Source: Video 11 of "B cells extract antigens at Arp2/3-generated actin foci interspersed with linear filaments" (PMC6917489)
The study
The authors image actin in B cells that contact plasma membrane sheets (PMSs) carrying a surrogate antigen, an antibody that binds the B cell receptor. PMSs are soft membrane remnants left on glass after sonicating HEK293T cells. The authors ask how actin organisation relates to the handling of membrane-bound antigen.

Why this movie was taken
It shows a subunit of the Arp2/3 complex (which nucleates branched actin), F-actin and antigen together in one live cell. A human Ramos B cell expressing ARPC2-mRuby and Lifeact-GFP sits on a PMS loaded with fluorescent anti-IgM F(ab')2. No inhibitor is mentioned. TIRF microscopy shows only the thin layer near the contact surface. Four panels, left to right: antigen (white), ARPC2-mRuby (magenta, Arp2/3 complex), Lifeact-GFP (green, F-actin), overlay. The arrow marks an antigen cluster the authors chose to follow. The printed clock runs from 0.0 to 142.8 s; no scale bar is visible.

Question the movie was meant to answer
How do the ARPC2 and F-actin signals behave in space and time relative to the arrowed antigen cluster, and does the cluster itself change?

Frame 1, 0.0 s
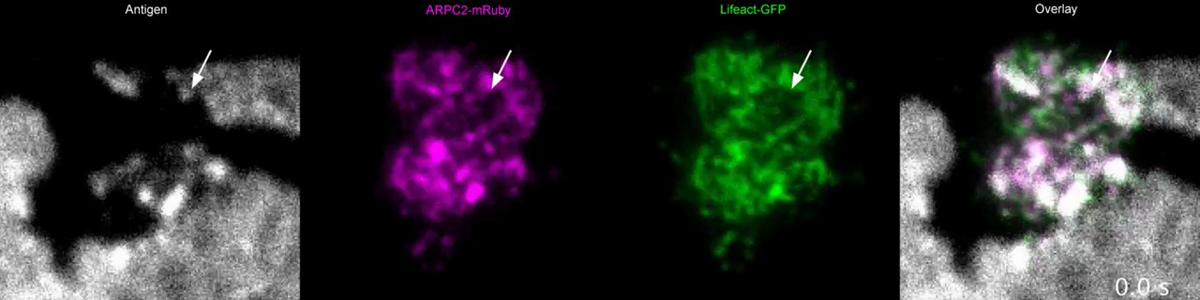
A Ramos B cell is gripping antigen-bearing membrane from below, and its contact is already mature at the clock's start. Anti-IgM on the PMS binds and crosslinks the B cell receptor. In B cells generally, receptor signalling gathers antigen into microclusters and activates nucleation-promoting factors that switch on Arp2/3, which branches new filaments off existing ones. Myosin II and actin polymerisation can then supply force to pull antigen off the membrane for endocytosis and later presentation. By following ARPC2, F-actin and antigen together, the experiment asks whether branched actin assembles at a given cluster and what becomes of that antigen.

The cell straddles PMS edges and a region poor in antigen, which may be bare glass or membrane it has already stripped. Antigen beneath it is gathered into clusters, several brighter than the surrounding sheet, so receptor engagement has begun. F-actin forms a mesh of foci and short strands rather than a smooth peripheral ring. ARPC2 is patchy too, with its strongest foci in the half of the contact holding the brightest clusters, though overlap alone does not show nucleation there. The arrowed cluster is small and dim, beside a sheet edge, with only modest ARPC2 and F-actin nearby. One frame cannot tell whether it is being pulled.

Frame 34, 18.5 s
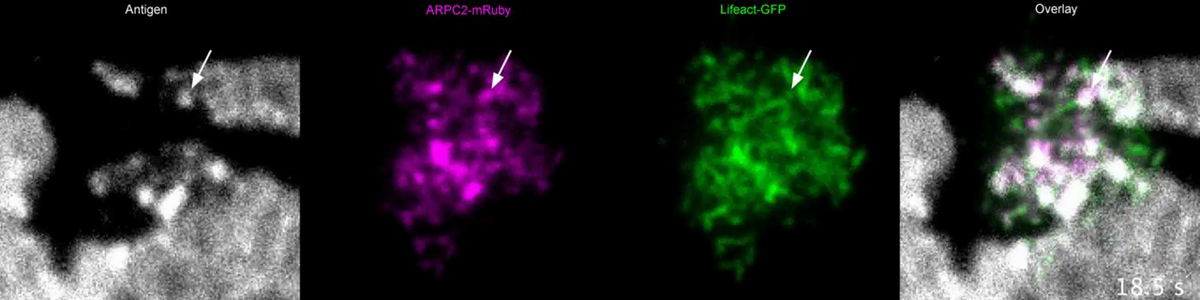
The arrowed antigen is gathering into a tighter microcluster, and branched actin starts to assemble beside it. Antigen moves first: it begins as a faint, diffuse patch that about doubles in signal within 10 s and is a compact spot by 12 s, still close to the sheet edge, while the surrounding sheet barely brightens. Receptors are probably collecting more bound antigen there, although bunching of the soft membrane would also concentrate the signal. ARPC2 and F-actin at the site are below the cell average at the start and both rise from about 10 to 12 s, roughly doubling by 18 s, with ARPC2 clearest against one flank of the cluster. That order fits receptor signalling recruiting Arp2/3, but F-actin rises around the cluster as well as on it, so this could still be the passing mesh.

Across the contact, actin foci and strands rearrange within seconds, whereas the larger antigen clusters and the strongest ARPC2 foci beside them largely hold position. The network is therefore turning over much faster than the antigen moves. The cell also spreads a ragged, F-actin-rich edge across the antigen-poor gap, so its margin is still exploring even though the contact is mature.

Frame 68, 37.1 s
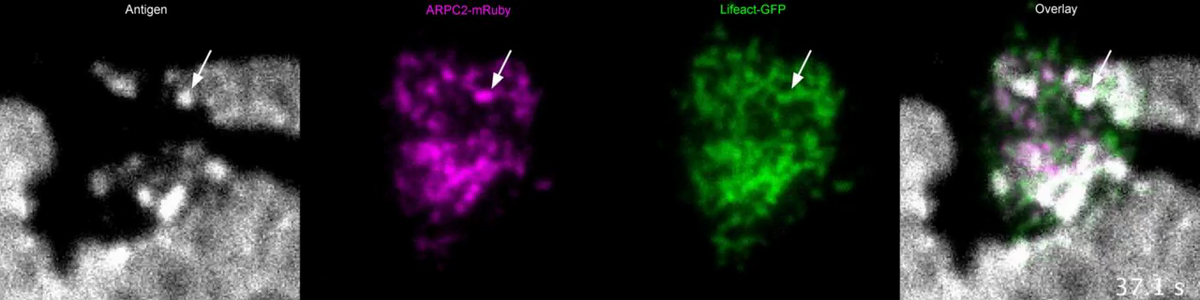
The B cell now appears to be building a branched-actin focus at the arrowed antigen cluster, and the antigen there keeps accumulating. ARPC2, previously patchy on its flank, condenses into a compact focus by about 24 s and persists to 37 s, far longer than most neighbouring flicker. F-actin gathers there too, rounding into a distinct spot by about 27 s, thinning near 32 to 34 s, then stretching into a short strand joined to the surrounding mesh. Receptor signalling is probably sustaining Arp2/3 there while filaments turn over. F-actin drops by about a third in that dip and ARPC2 by only about a sixth, but both fall and recover together, so a change in membrane apposition could contribute. The antigen signal rises by roughly a third while the sheet stays level, which points to continued collection of antigen; the cluster barely moves, so there is no sign of extraction yet.

Elsewhere, the cell withdraws its exploratory edge from the antigen-poor gap, leaving a small actin-containing remnant. Actin thins over part of the gap, while the densest ARPC2 and F-actin stay near the large clusters, suggesting that antigen-rich contacts retain the network better.

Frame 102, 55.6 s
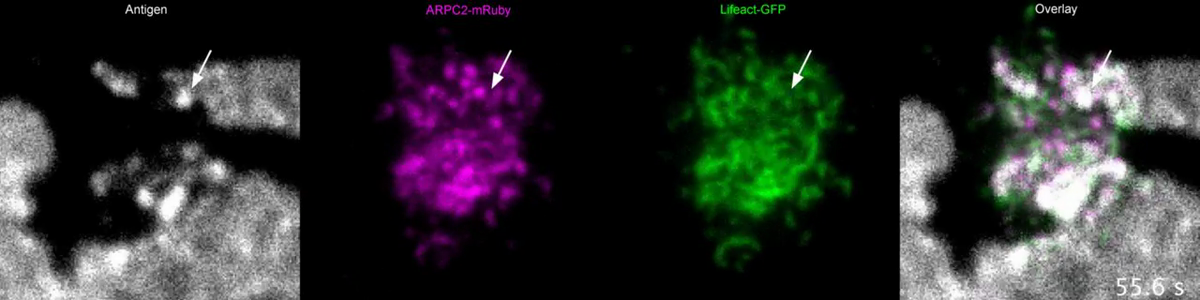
The B cell's branched-actin focus at the arrowed cluster peaks and then comes apart, while the antigen stays put and still gains a little. ARPC2 is strongest there at about 38 to 42 s, stretches into a short bar by 46 s and is low by about 48 to 52 s. By 55.6 s several small ARPC2 puncta lie around the site, one of them close to the cluster. The focus therefore lasted roughly 25 to 30 s, and F-actin beside it also loses its distinct strand as ARPC2 fades. Arp2/3 is probably being released by debranching and filament disassembly faster than new branches form, although local lifting of the cell membrane out of the TIRF layer could contribute. The antigen remains compact and becomes slightly brighter while the sheet does not, so this episode of assembly gathered or held antigen without visible extraction, and the cluster outlasts its actin focus.

Elsewhere, the cell refills the antigen-poor gap with fine F-actin strands and scattered ARPC2 puncta, so the earlier thinning there was temporary. The densest ARPC2 still sits near the large clusters, though its internal pattern keeps rearranging.

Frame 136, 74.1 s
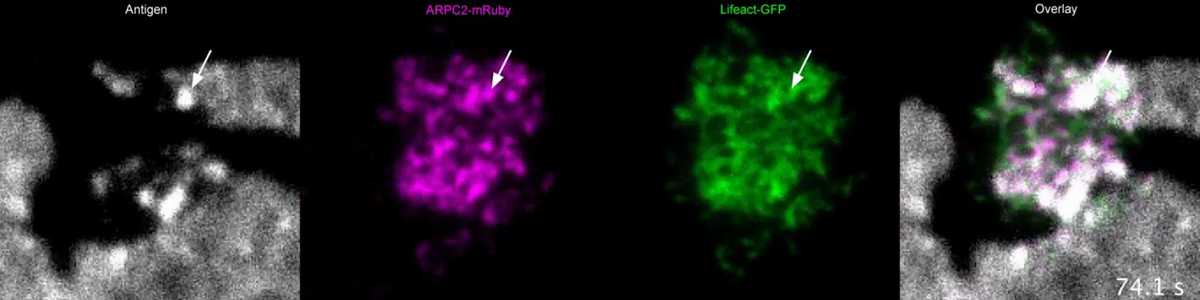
The B cell appears to start a second round of branched-actin assembly at the arrowed cluster, so the earlier disassembly did not end its activity there. F-actin brightens weakly on the cluster's flank at about 57 to 61 s and subsides by about 64 s. ARPC2 then rises first, by about half between 66 and 69 s, while F-actin at the site is still low. F-actin follows, with a short strand by 71 s that thickens into a bright focus beside the cluster at 74 s, where ARPC2 has become a broad, strong patch. Arrival of Arp2/3 before filaments is the order expected if new branches are being nucleated, probably because receptor signalling persists, though one onset is too little to establish a rule. The antigen stays compact and in place and clearly brightens against a sheet that is now dimming, so the cell is still gathering antigen here, with no visible extraction.

Near the large clusters, the dense network breaks into separate foci by about 61 s, then rebuilds from 64 s, mostly toward the antigen-poor gap. An actin-poor hole opens on the sheet side and persists as the bordering strand thins, probably through local disassembly or membrane lifting. The big antigen clusters barely move throughout.

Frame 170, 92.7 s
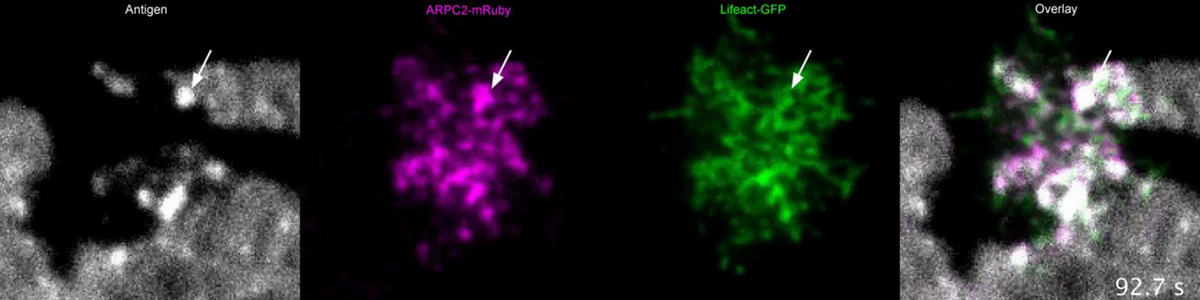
The B cell's second round of branched-actin assembly at the arrowed cluster is now sustained, which supports recurrent Arp2/3 recruitment over flicker. F-actin curves around the cluster's flank at 77 s, condenses into a bright focus by about 80 s, then opens by 86 s into a loop around a small actin-poor hole beside the antigen. On the cluster itself both signals dip at about 81 s and recover, F-actin by about 84 s and ARPC2 by about 88 s. ARPC2 shrinks from a broad patch into a compact focus that overlaps the cluster and is still strengthening at 92.7 s, while F-actin there stays well above the cell average. The two therefore behave as one branched network that is remodelled rather than lost. The antigen stops gaining, looks rounder and stays bright and in place, so extraction is still not evident.

Elsewhere, the network thickens across the antigen-poor gap until about 87 s, most strongly beside the arrowed site, then thins on the far side of the gap, and F-actin brightens beside the largest cluster. Thin, ARPC2-poor F-actin spikes extend from the margin, resembling filopodia, whose filaments are typically bundled and unbranched.

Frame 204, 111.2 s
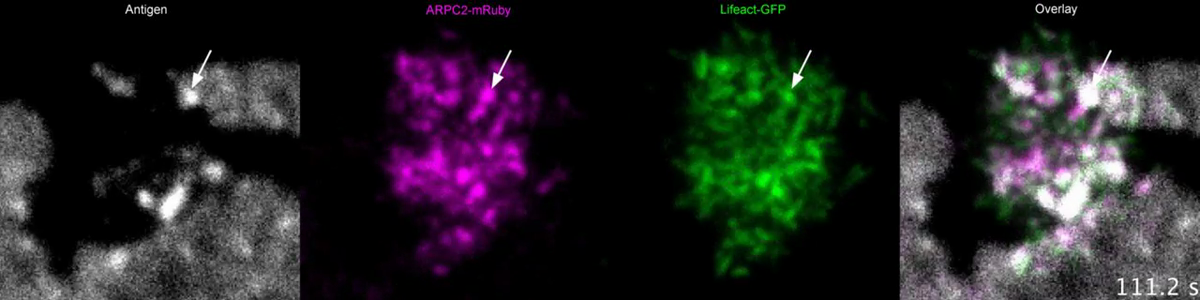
The B cell holds Arp2/3 at or beside the arrowed cluster throughout this interval, and near its end the antigen begins to move. The ARPC2 focus is at its brightest at about 93 to 95 s, narrows by about 101 s while shifting slightly off the cluster, and by 111 s stretches into a short bar reaching from the cluster into the contact. This second focus has outlasted the first. F-actin on the antigen weakens along with ARPC2 until about 107 s and both strengthen again at about 109 s, F-actin as a small bright spot, so the branched network is renewed there. From about 107 s the antigen, still compact and bright, slides toward the sheet by about a quarter of its own width. It has not clearly lost signal beyond the general dimming, so this looks like force on the cluster or on the membrane beneath it rather than extraction.

Elsewhere, the network stays thin over the antigen-poor gap and the longest sideways spike retracts. An ARPC2-bearing strand forms between the arrowed site and the large clusters from about 101 s and persists. The cell also spreads ARPC2-rich actin over the sheet beyond the largest cluster, enlarging its contact, while the large clusters stay anchored.

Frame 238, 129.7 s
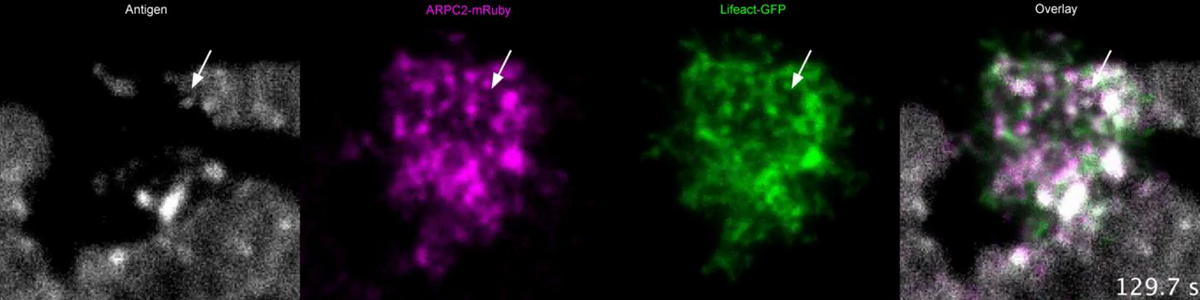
The arrowed antigen is drawn along the sheet edge and largely lost, most likely pulled off by the B cell. Still distinct at 114 to 117 s, the cluster slides farther toward the sheet, then from about 118 s stretches into a streak and fades. Part of it shifts by about one cluster width to lie beside and partly under a new focus of ARPC2 and F-actin, which builds from about 120 s and is strongest at 127 to 130 s. By 129.7 s a weak spot remains at the original site and a faint patch at the new focus. Retained clusters and the sheet dim by roughly a tenth over the same time, far less than this cluster, so bleaching or focus drift is a poor explanation. The neighbouring sheet gains too little antigen to account for the loss by spreading. Internalisation would carry antigen upward out of the TIRF layer, though lifting without uptake is not excluded.

The original focus loosens from about 117 s, so branched actin does not simply vanish with the antigen: it fades where the cluster was and grows where the streak ends. That fits actin-linked pulling without proving it supplied the force.

The cell meanwhile concentrates ARPC2 and F-actin along its sheet-side margin, including a strong focus beside another small antigen cluster that still persists.

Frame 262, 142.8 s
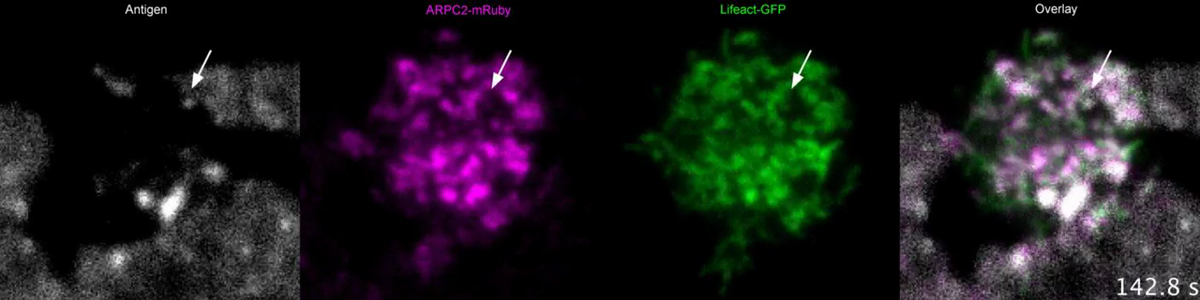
The B cell shows no recovery of the arrowed antigen cluster. The faint patch under the sheet-side actin focus disappears by about 133 s, leaving only a small residual spot near the original site. The loss has therefore lasted about 10 s since it became nearly complete, which strengthens the case for extraction over a brief height change, although TIRF cannot follow antigen into the cell to confirm uptake. The sheet-side focus weakens after the patch has gone but does not vanish, so branched actin outlives the antigen it accompanied.

Arp2/3 and F-actin also remain active on the other side: a focus just inward of the site lengthens into a short strand from about 132 to 138 s, then weakens by 143 s, beside a persistent actin-poor hole. This could be ordinary network turnover or actin linked to departing antigen, but no antigen visibly travels with it.

At the large clusters, the cell gathers F-actin into a dense patch by about 134 to 138 s, then splits it into smaller foci while ARPC2 stays strong. The actin focus beside the small retained cluster spreads along the margin, yet that cluster persists. Branched actin therefore accompanies both lost and retained antigen, so its presence alone does not predict extraction within this movie.

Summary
Antigen on the PMS engages B cell receptors, and their signalling is known to activate Arp2/3, which builds branched actin. This Ramos B cell keeps its large antigen clusters nearly fixed while its actin mesh remodels within seconds and its margin repeatedly explores and leaves the antigen-poor gap. At the arrowed site, antigen tightens into a microcluster by about 12 s, and ARPC2 and F-actin rise there from about 10 s. The antigen keeps brightening until about 78 s. ARPC2 condenses beside it by 24 s, peaks at 38 to 42 s and disperses by about 50 s without visible antigen loss. A second assembly begins with ARPC2 at 66 to 69 s and F-actin at 71 to 74 s, and stays strong, with short dips, until about 117 s. F-actin changes shape between spots, strands and a loop. The antigen slides toward the sheet from about 107 s, stretches and fades between about 117 and 133 s beside and partly under a new ARPC2 and F-actin focus, and does not recover by 142.8 s. The whole sheet also dims, probably by bleaching, but gradually and less than this cluster. Extraction is therefore the likeliest reading.

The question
The movie answers this partly. ARPC2 and F-actin gather at the arrowed cluster in two episodes (37.1 s; 74.1 to 111.2 s) and largely rise and fall together. The cluster clearly changes: it is faint at 0.0 s, compact and bright at 37.1 s, brighter at 74.1 s, displaced but still present at 111.2 s, and reduced to a weak remnant at 142.8 s. Its loss follows the longer ARPC2 episode. The original focus then fades while a new one builds where the stretched antigen ends (129.7 s). That sequence fits branched actin aiding extraction. It does not prove that actin supplied the force, because one cluster was followed without inhibition, and TIRF cannot show uptake.

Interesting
First, the antigen does not simply fade in place: between about 107 and 130 s it shifts by about its own width, draws out into a streak and disappears beside and partly under a newly built actin focus. The cell may drag antigen sideways before lifting it, or the membrane edge may recoil; I am fairly sure of the movement, less of the cause. Labelling the sheet membrane as well as the antigen, and repeating with Arp2/3 or myosin II inhibited, would test it.

Second, antigen fate differs between sites. Dim patches beside the antigen-poor gap largely disappear between 74.1 and 111.2 s, losing more signal than the brighter sheet does, so bleaching alone does not explain them. The large clusters persist despite strong ARPC2. Small clusters may be easier to detach, or large ones better anchored to the sheet; the largest is partly saturated in the display, so a modest loss there could be hidden. Tracking many clusters by size, with bleaching correction and a pH-sensitive or internalisation label, would test it.

Third, thin F-actin spikes with little ARPC2 extend around 92.7 s, and the longest retracts by 111 s. They could be filopodia probing for antigen, which is tentative. Imaging fascin or formins, and inhibiting formins, would test their origin and role.

